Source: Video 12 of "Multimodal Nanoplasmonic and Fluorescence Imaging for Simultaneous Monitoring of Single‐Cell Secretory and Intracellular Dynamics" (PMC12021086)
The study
The authors built a microscope that maps secreted molecules around single living cells with a gold nanohole sensor, without labels, and also films fluorescence inside the same cells. Each cell sits in an open-top polymer microwell (150 µm diameter).

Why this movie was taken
It is one channel of a set on the same cell (bright-field, PIP-mVenus, Gem-mCherry, IgM secretion map, SYTOX); by order in the text this is Gem-mCherry. The cell is a B2A2 rat IgM-secreting hybridoma cell stably carrying the PIP-FUCCI reporters. Red is Gem-mCherry (mCherry on Geminin 1-110), which by design is absent in G1, builds up from the start of S and stays until mitosis. The thin white line is the computed cell boundary; signal outside it was set to zero. The dashed circle is unlabelled, probably the microwell edge. Single panel, one image every 15 min for 20 h (clock in min), 40X water-dipping objective; no scale bar in the frames.

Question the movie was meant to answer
Does the Gem-mCherry signal in this cell change over the recording, when and how, and what does that indicate about its cell cycle phase?

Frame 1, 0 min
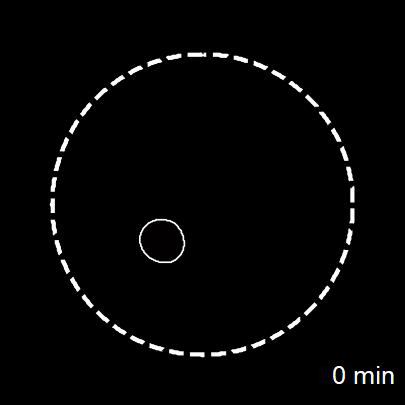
The system is a single B2A2 hybridoma cell, a fusion of an antibody-producing B-lineage cell with a myeloma. It both divides and continuously exports IgM through its secretory pathway. It reports its cycle phase through Gem-mCherry, a geminin fragment whose abundance is set by destruction. From other work, the ubiquitin ligase APC/C with its activator Cdh1 sends geminin to the proteasome from the end of mitosis through G1. Around S entry, CDK activity and the inhibitor Emi1 shut APC/C-Cdh1 off, so newly made reporter survives and accumulates, mainly in the nucleus, until APC/C removes it in mitosis. The movie asks whether this one cell makes that switch within 20 h while its IgM output is mapped in parallel.

At 0 min the cell is alone, rounded and unattached-looking, as expected of a lymphoid cell. It is about 18–19 µm across, taking the well wall seen in the companion bright-field film as 150 µm; the dashed circle lies well inside that wall. The computed boundary may sit slightly outside the membrane. The cell's interior shows no detectable Gem-mCherry, and no nucleus stands out. The cell is therefore very probably in G1, with APC/C-Cdh1 active. Very early S, with reporter still below the display threshold, or weak reporter expression would look the same in this channel, but the companion film shows strong PIP-mVenus in the same cell at 0 min, which fits G1 (or quiescence) and argues against S.

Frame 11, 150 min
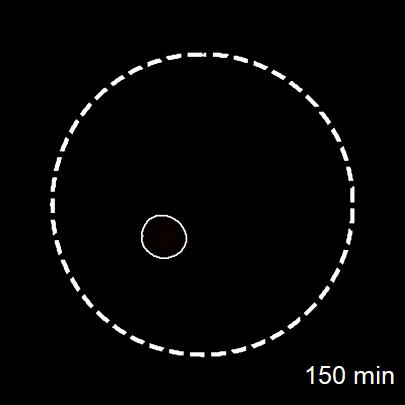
The cell begins to spare Gem-mCherry from destruction, as expected when APC/C-Cdh1 shuts off around S entry. The reporter stays at the noise level to about 90 min, with no steady change, and then rises step by step from about 105–120 min to 150 min. This slow, same-direction rise is what synthesis without degradation would give. The faint signal at 135–150 min lies in the middle of the cell and fades toward the boundary, which fits a nuclear pool, though no nuclear edge is resolved. The companion film of the same cell dates the switch independently: PIP-mVenus holds to 60 min and is lost between 60 and 105 min, half gone at about 83 min. In other cells PIP-mVenus is degraded as S phase begins (PMC11564245), so the cell was in G1 at the start and entered S at about 75–90 min; mCherry maturation may explain why Gem-mCherry appears a little later. In this channel alone the signal is still close to the detection limit at 150 min.

The cell also flexes from round to oval and back while moving less than 2 µm per step, probably through cortical actomyosin activity, and shows no sign of division.

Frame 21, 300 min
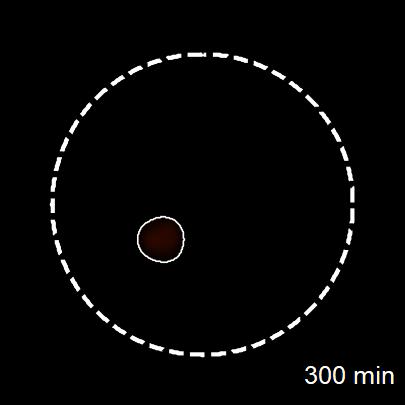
The cell is now steadily accumulating Gem-mCherry, so APC/C-Cdh1 has very probably stayed off and the cell is in S phase. The reporter strengthens gradually from 150 to 300 min, with no drop or sudden jump. This is what continued synthesis of a protein that is no longer destroyed predicts, and it makes focus drift or autofluorescence very unlikely causes. In cycling cells, the same switch spares endogenous geminin, which binds Cdt1 and prevents origins from being licensed twice. The reporter fragment lacks that Cdt1-binding region, so it reports the switch without showing DNA synthesis directly. PIP-mVenus, the better test of S phase, stays at its floor in the companion film throughout this interval, as expected while the cell replicates.

The reporter remains strongest in the cell's interior and fades toward the boundary, consistent with the large nucleus of a lymphoid cell, though out-of-focus light blurs any nuclear edge. The cell becomes oval, then rounds up again, without dividing. These reversible changes fit cortical flexing rather than mitotic rounding.

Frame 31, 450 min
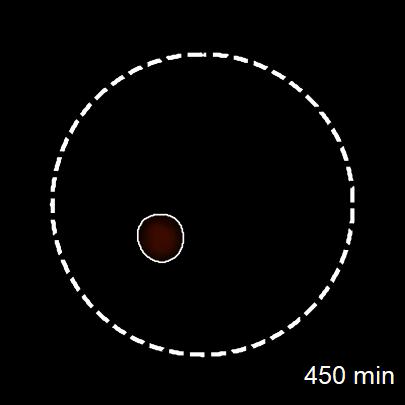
The cell is still adding Gem-mCherry faster than it loses it, so APC/C-Cdh1 has very probably now been off for about six hours and the cell is most likely well into S phase. The reporter strengthens gradually from 300 to 450 min with no plateau or drop, as expected for a stabilised protein whose synthesis still outpaces its slow turnover. Gem-mCherry alone cannot say when S ends, because the reporter persists through G2. In other cells, PIP-mVenus is destroyed by CRL4-Cdt2 on PCNA-loaded DNA during replication and returns in G2; in the companion film it remains near its floor to 450 min, so this cell has not yet finished S.

The reporter keeps to one broad central pool, consistent with a single intact nucleus. The cell stays undivided but is getting larger: it is now about 20 µm across, and its outlined area is roughly 15% greater than in the first 2.5 h. That is more than the frame-to-frame scatter, so interphase growth is likely, although a loosely held cell that flattens would look similar. Between 375 and 405 min the cell also shifts about 3 µm one way and then about 4 µm back, while the well stays still, so this is movement of the cell.

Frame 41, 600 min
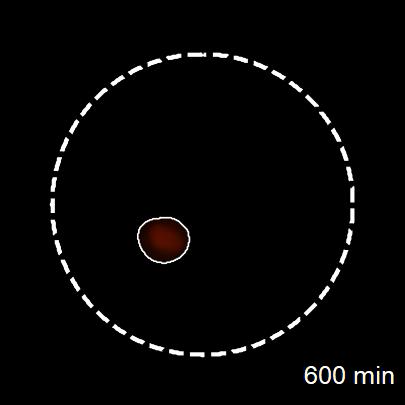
The cell is still building up Gem-mCherry, so APC/C very probably remains off and the cell is in S, nearing its end. The reporter strengthens gradually from 450 to 600 min, with no drop that would signal destruction in mitosis. This reporter cannot tell late S from G2. In the companion film PIP-mVenus creeps up slightly from about 480 min, but stays dim and spread through the cell at 600 min rather than nuclear, so a clear G2 return has not yet happened.

The reporter now stands out as a more distinct, oval central pool, consistent with a nucleus that has stayed intact; in mitosis, envelope breakdown would be expected to spread the reporter through the cell. From about 525 min the pool's long axis changes direction, tilting one way through 555 min, the other by 570 min, and lying along the cell's long axis at 600 min. Probably the loosely held cell is rolling, or its cortex is deforming and turning the nucleus. The cell ends oval, about 22 by 19 µm, which more likely reflects this flexing than the start of division, as no furrow appears.

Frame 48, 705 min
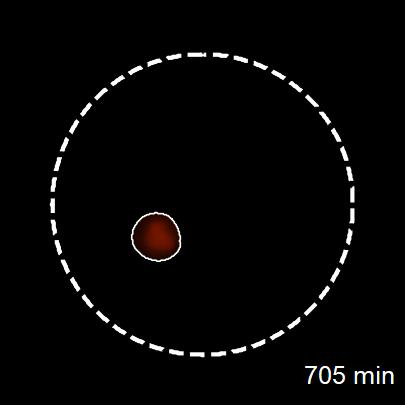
The cell is still accumulating Gem-mCherry, so APC/C very probably remains off. The reporter strengthens gradually from 600 to 705 min, with neither the plateau expected once turnover balances synthesis nor the drop expected from destruction in mitosis. Gem-mCherry alone cannot separate late S from G2, but in the companion film of the same cell PIP-mVenus returns to the middle of the cell between about 630 and 705 min. In other cells that return marks the start of G2 (PMC11564245), so this cell has probably just finished an S phase of about 9–10 h.

The reporter remains concentrated in one central pool, which suggests the nuclear envelope is still intact. That pool changes outline, from tilted oval to broader at 690 min and roughly triangular at 705 min. The nucleus is probably turning or being deformed along with the cell; blur prevents telling this from a truly lobed nucleus.

The cell loses its oval shape by about 630 min and ends nearly round, about 20 µm across, supporting reversible flexing at 600 min. It wanders back and forth, with its largest steps, about 3 µm each, between 675 and 705 min. This could be weak crawling or passive drift of a loosely attached cell. Rounding alone does not indicate mitosis.

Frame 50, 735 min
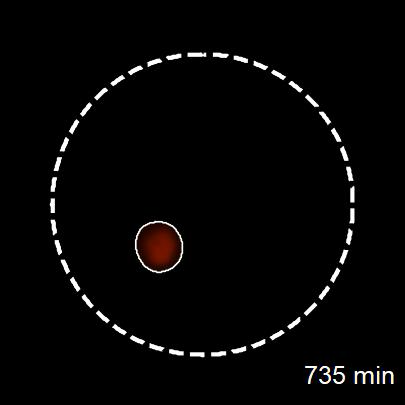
The cell is holding its Gem-mCherry pool, so APC/C very probably remains off; the companion PIP-mVenus signal keeps returning, so early G2 is now the best reading. Total reporter changes little over these 30 min, a gain of only about 6%. That is too short to call a plateau at such a slow rate of rise, but it rules out a large loss through mitotic destruction.

The reporter-rich region, probably the nucleus, goes from roughly triangular to nearly round at 720 min and a broad oval at 735 min. This quick recovery favours a nucleus that is turning or being squeezed, rather than one that is permanently lobed. At 720 min it sits off-centre, which could reflect cell rolling or a cytoplasm crowded on one side by secretory organelles, not visible here.

The cell itself shifts about 4 µm, mostly after 720 min, and lengthens slightly along its direction of travel. Weak crawling could do this, but so could drift with passive deformation. No furrow appears.

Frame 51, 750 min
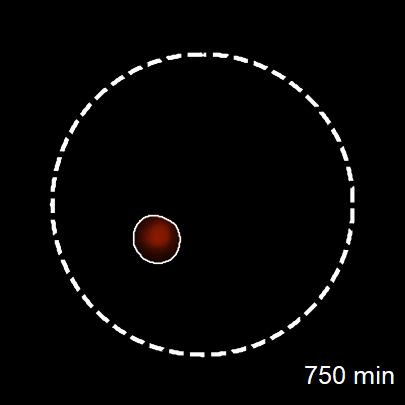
The cell keeps its Gem-mCherry, so APC/C very probably remains off, and with PIP-mVenus still climbing in the companion film G2 fits best. The reporter pool changes from a broad oval to a smaller, rounder and brighter one within 15 min, while the total reporter in the cell stays the same. Redistribution therefore explains the change better than a burst of synthesis. Probably the nucleus has turned so that its long axis points more along the line of view, stacking the same reporter over a smaller area; a focus change could add to this. Mitotic entry is a poor fit, because envelope breakdown should spread the reporter rather than concentrate it.

The cell moves about 3 µm and shortens to nearly round, about 20 µm across. The pool now lies toward the side the cell is moving to, leaving a reporter-poor region behind. Crawling lymphocytes often carry the nucleus forward, but this cell shows no clear tail, so rolling or drift explains it equally well.

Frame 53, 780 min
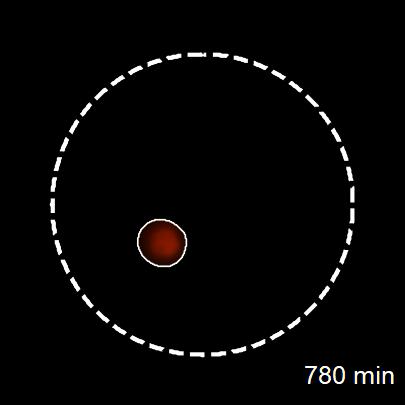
The cell is probably reshaping its cortex actively and moving its body with it, while keeping its Gem-mCherry. By 765 min it has pushed out a broad, blunt lobe, with a dent on one side, and by 780 min it has taken the lobe back and is nearly round. The cell body shifts about 3 µm in the lobe's direction, and the reporter pool then lies toward that side. This sequence favours amoeboid crawling over the passive rolling or drift considered earlier. Actin-driven protrusion and a pressure-driven bleb both remain possible, since 15 min sampling misses how the lobe formed.

The lobe holds little reporter, so it is probably mostly cytoplasm, with the nucleus remaining in the main body. The dent is not a cleavage furrow, because the reporter stays in one pool and the cell re-rounds undivided. Total reporter changes little (about 6% more over 30 min), so APC/C very probably remains off, most likely in G2.

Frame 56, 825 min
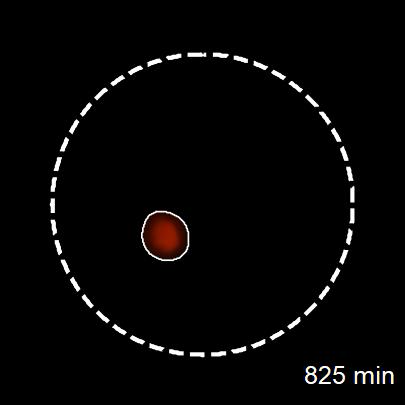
The cell is adding to its Gem-mCherry pool while its nucleus probably shifts within the cell, so APC/C very probably remains off, most likely in G2. The reporter pool lies increasingly to one side at 795 and 810 min, leaving the opposite side reporter-poor, then returns to the middle as a tilted oval by 825 min. A nucleus displaced by cortical flexing, or carried round as the cell rolls, would both explain this. The reporter-poor side is probably cytoplasm, perhaps rich in ER and Golgi, as in plasma cells with an eccentric nucleus. Total reporter is about 14% higher at 825 than at 780 min, with no sign of mitotic loss.

The cell reverses direction: it shifts about 3 µm away from its reporter-rich side by 810 min, then about 4 µm back by 825 min. The nucleus therefore does not consistently lead, which weakens my earlier preference for amoeboid crawling; restless, undirected flexing or rolling fits as well. The outline is briefly oval at 795 min, but no furrow forms.

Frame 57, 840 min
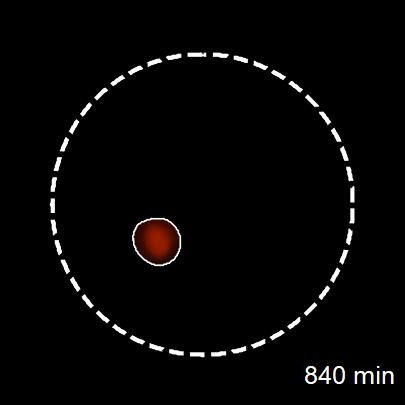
The cell is holding its Gem-mCherry pool while its whole body shifts, so APC/C very probably remains off, and G2 is the best reading. Total reporter is unchanged over these 15 min, with no mitotic loss and no spread through the cell that would suggest envelope breakdown.

The cell travels about 4 µm toward the nearest well wall and goes from slightly oval to nearly round, about 20 µm across. The reporter pool, probably the nucleus, travels with it as a similar tilted oval, staying near the centre and slightly toward the trailing side. That argues against much rolling in this step, although a roll of only 20–30° could be missed with a blurred, near-central nucleus. Slow crawling or drift fits better, but no clear protrusion or tail separates the two. The net speed, about 0.27 µm/min, is far below that of actively migrating lymphocytes in other work, which commonly cover several µm per minute.

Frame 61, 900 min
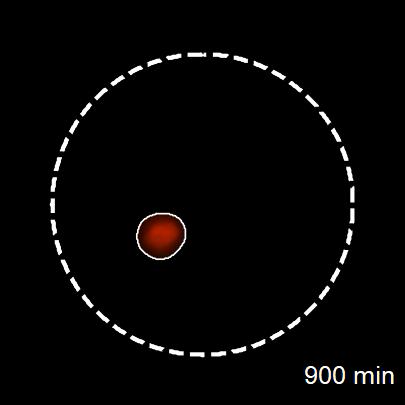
The cell is visibly adding Gem-mCherry, so APC/C very probably remains off. Total reporter is nearly level from 825 to 870 min, then steps up by 885 and 900 min, about 13% above 840 min. Its pool does not clearly shrink, so continued synthesis explains this better than the compaction suspected at 750 min, although a focus change could add to it. Such short level stretches alternate with steps and lie within an overall climb: total reporter at 855 min is already about 23% above 750 min, so accumulation has not stalled. With PIP-mVenus back for several hours in the companion film, the cell is very probably in G2 rather than a slow S phase.

The reporter pool, probably one intact nucleus, turns its long axis by roughly a quarter turn, passing through a broad, slightly triangular form at 885 min. The nearly round cell shifts only 1–3 µm per step, back and forth, ending about 3 µm nearer the well centre. Rolling or cortical flexing fits this better than directed crawling, and no furrow forms.

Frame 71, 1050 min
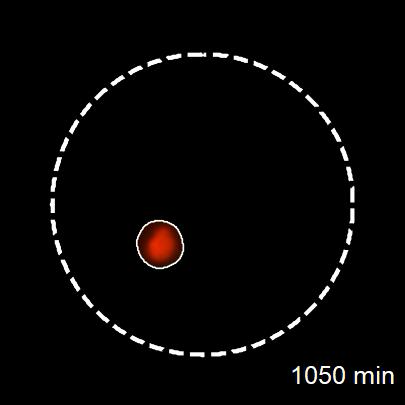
The cell is still accumulating Gem-mCherry, so APC/C very probably remains off. Total reporter changes little from 900 to 960 min, then strengthens to end about 25% above 900 min. Its pool looks compact at 1020 min but is longer and still bright at 1050 min, so compaction alone does not explain the rise; nuclear orientation or focus may contribute. In the companion film PIP-mVenus is strong throughout, so the cell is very probably in G2, and has been for six hours or more. In other cycling cells with this reporter G2, or G2 with mitosis, averages only about 2–3 h (PMC11564245, PMC11219882), so a delayed or arrested G2 is plausible here, although hybridomas may differ.

The pool goes from broad to nearly triangular, then to an elongated oval with one tapered end, probably a nucleus turning or being squeezed. The cortex flattens at 930 min and forms a blunt corner at 1005 min, both reversed within 15 min. The cell wanders up to about 3 µm between views, without a furrow or the reporter spreading through the cell.

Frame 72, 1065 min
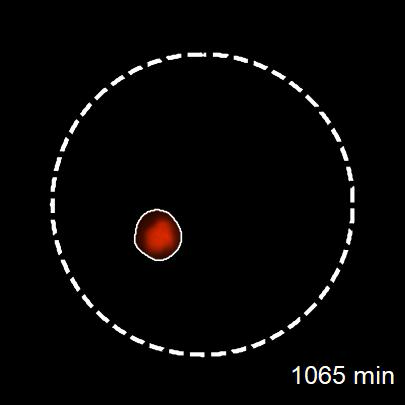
The cell is holding its Gem-mCherry rather than destroying it, so APC/C very probably remains off, with a prolonged G2 or an arrest there the best readings. Total reporter is the same as at 1050 min, and the reporter stays in one pool, with no mitotic loss or spread through the cell.

The cell shifts about 4 µm, running more alongside the nearest well wall than toward the centre, and lengthens slightly in that direction to about 21 by 19.5 µm. Its trailing side flattens obliquely, while its front stays broad and holds little reporter on one flank. Cortical contraction during slow crawling could produce this, but so could drift with passive deformation. The reporter pool loses its tapered end and becomes broader and more angular without leading the cell, which again suggests a nucleus being turned or squeezed. The elongation is within the cell's earlier reversible flexing, and no furrow forms.

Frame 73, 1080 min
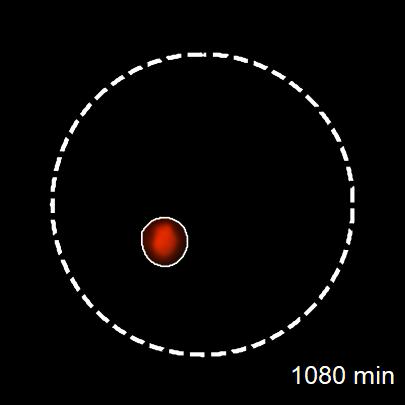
The cell keeps its Gem-mCherry pool while probably turning or squeezing its nucleus, so APC/C very probably remains off and a prolonged G2, or an arrest there, is still the best reading. The reporter pool goes from broad and angular to a narrower, more central oval, slightly brighter in the middle, while total reporter stays the same. That fits the same reporter stacked more deeply along the line of view better than a burst of synthesis, though a focus change could contribute. Mitotic entry fits poorly, because the reporter stays concentrated instead of spreading through the cell.

The cell shifts about 4 µm alongside the well wall, roughly back toward the end that was trailing at 1065 min. It loses the oblique flattening there and becomes nearly round, with only a small blunt corner left on the wall-facing side. This reversal weakens the case for directed crawling; undirected cortical flexing, rolling or drift fits better. No furrow forms.

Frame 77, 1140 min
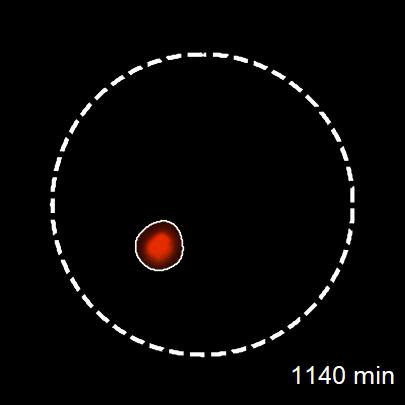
The cell is still retaining its Gem-mCherry and adding to it, so APC/C very probably remains off, more than 17 h after S entry. A prolonged G2 or an arrest there still fits. Total reporter rises about 9% over this hour. The pool goes from a narrow oval to a broader one by 1110 min, then becomes rounder and more evenly bright by 1125–1140 min. A turning or rounding nucleus could account for the shape change, with modest synthesis on top; the core has reached the display maximum, so the true rise is probably larger. The reporter does not spread through the cell, so the nuclear envelope is probably intact.

The cell moves only 1–2 µm per step, back and forth, for a net shift of about 3 µm toward the nearest wall. It is nearly round until 1125 min, then flattens obliquely on one flank by 1140 min, consistent with cortical flexing. The single pool and absence of a furrow argue against division.

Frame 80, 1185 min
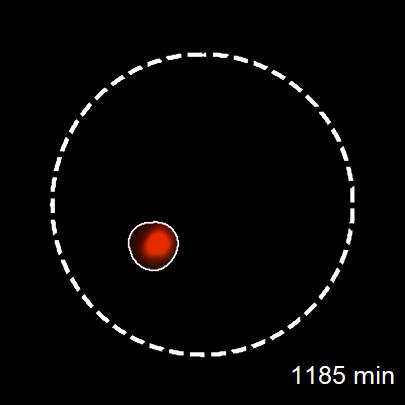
The cell reaches nearly 20 h still retaining Gem-mCherry, so APC/C very probably remains off. Over the whole recording, undetectable reporter gave way from about 105–120 min to a slow climb with short level stretches and no lasting drop. Together with the companion PIP-mVenus film, this fits passage from G1 through S into a long G2, without mitosis; a G2 arrest cannot be excluded. In this interval the core sits at the display maximum, so only a small further gain in total reporter, about 4%, can be seen.

The reporter pool, probably one intact nucleus, goes from rounded to a tilted oval at 1155–1170 min, then broadens again by 1185 min. This reversal supports turning or squeezing rather than growth. The cell shifts 1–2 µm per step, then about 3.5 µm after 1170 min, largely alongside the wall. Its pool lags toward the trailing side, leaving reporter-poor cytoplasm in front. Cytoplasm advancing before the nucleus, or rolling, could explain this. The cell re-rounds without a furrow.

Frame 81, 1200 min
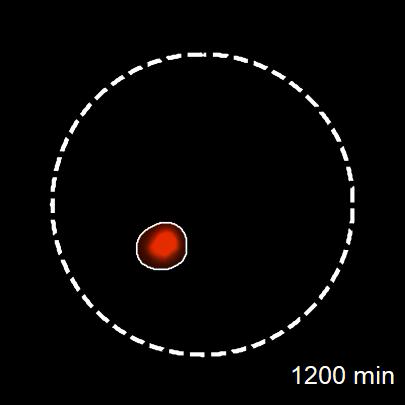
The cell ends the 20 h recording still retaining Gem-mCherry, so APC/C very probably remains off and the movie closes without mitosis. The core is at the display maximum, but its saturated area widens and total reporter is about 7% higher than at 1185 min, with no sign of loss. One step could include a change of focus or orientation, yet the total is also about 19% above 1095 min, so accumulation probably continues to the end. With PIP-mVenus strong in the companion film, a prolonged G2, or an arrest there, is the best reading. In its SYTOX film the cell stays dark, so it is very probably alive.

The cell shifts about 3.5 µm obliquely away from the nearest wall, toward the side where its reporter pool lay at 1185 min. The pool, probably one intact nucleus, moves less, so it ends closer to the cell's centre, as a tilted oval. Cytoplasm advancing past the nucleus, or a partial roll, would both explain this. One flank flattens obliquely and the outline becomes slightly angular, about 22 by 20 µm, fitting the same cortical flexing as before, with no furrow.

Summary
The cell reports its cycle phase through controlled destruction. From other work, APC/C-Cdh1 degrades Gem-mCherry in G1; when it shuts off around S entry, newly made reporter survives, mostly in the nucleus, until mitosis. This single IgM-secreting hybridoma cell has no detectable reporter to about 90 min. The reporter emerges from about 105–120 min and then accumulates steadily to the end of the recording. Short level stretches (for example 825–870 and 900–960 min) and brief brightening or dimming of the core come mostly from the nucleus turning or squeezing; total reporter still gains about 23% from 750 to 855 min and 25% from 900 to 1050 min. From about 1095 min the core is at the display maximum, yet total reporter rises a further 19% or so by 1200 min.

The reporter stays in one pool, probably an intact nucleus that turns or is squeezed. The cell, about 18–19 µm across at the start, repeatedly flexes and re-rounds, puts out one blunt lobe at 765 min, and wanders up to about 4 µm per step without lasting direction. It shows no furrow, sustained reporter loss or division.

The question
Yes, Gem-mCherry changes: it goes from undetectable (0–90 min) to faint (120–150 min), intermediate (600 and 825 min) and strong (1065 and 1200 min), with no sustained drop. The cell therefore very probably switched APC/C-Cdh1 off near the start and left G1, without reaching mitosis by 20 h.

Gem-mCherry alone answers whether and how the signal changes, but cannot separate S, G2 and arrest. The companion PIP-mVenus film of the same cell does: PIP-mVenus is strong to 60 min, is lost by 105 min (half gone at about 83 min), stays near its floor for hours, and returns to the middle of the cell from about 630–700 min. The cell thus goes from G1 into S at about 75–90 min, spends about 9–10 h in S, and is in G2, with both reporters present, for the rest of the recording. The exact S/G2 time is uncertain by an hour or more, because PIP-mVenus first creeps up slowly from about 480 min.

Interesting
1. The cell stays in G2 for about 8–9 h or more without dividing. In other cycling cells with this reporter, G2, or G2 with mitosis, averages about 2–3 h (PMC11564245, PMC11219882), so this could mean delay or arrest, for example from DNA damage, isolation or illumination; hybridomas may also differ. Absence of division and the two-reporter state are well supported; the cause is unknown. The cell stays SYTOX-dark, so death does not explain it. Test: longer filming, DNA-damage markers, and comparison with cells in bulk culture and at lower light dose.

2. The cell's outlined area grows by roughly 20% between about 165 and 600 min, mostly during S, and then fluctuates around that level while the reporter keeps climbing. Growth may slow in G2, or the cell may simply flatten and re-round. Confidence is moderate for the rise and low for its meaning, because the area is a two-dimensional computed outline. Test: 3D volume or dry-mass imaging of many cells.

3. The reporter pool repeatedly changes orientation, shape and position as the cell flexes. Cortical actomyosin may squeeze the nucleus, or the whole cell may roll. The changes are clear; the mechanism is not. Test: faster 3D imaging with nuclear-envelope and actin markers, with and without myosin inhibition, aligned with the IgM map to see whether secretion direction follows nuclear position.

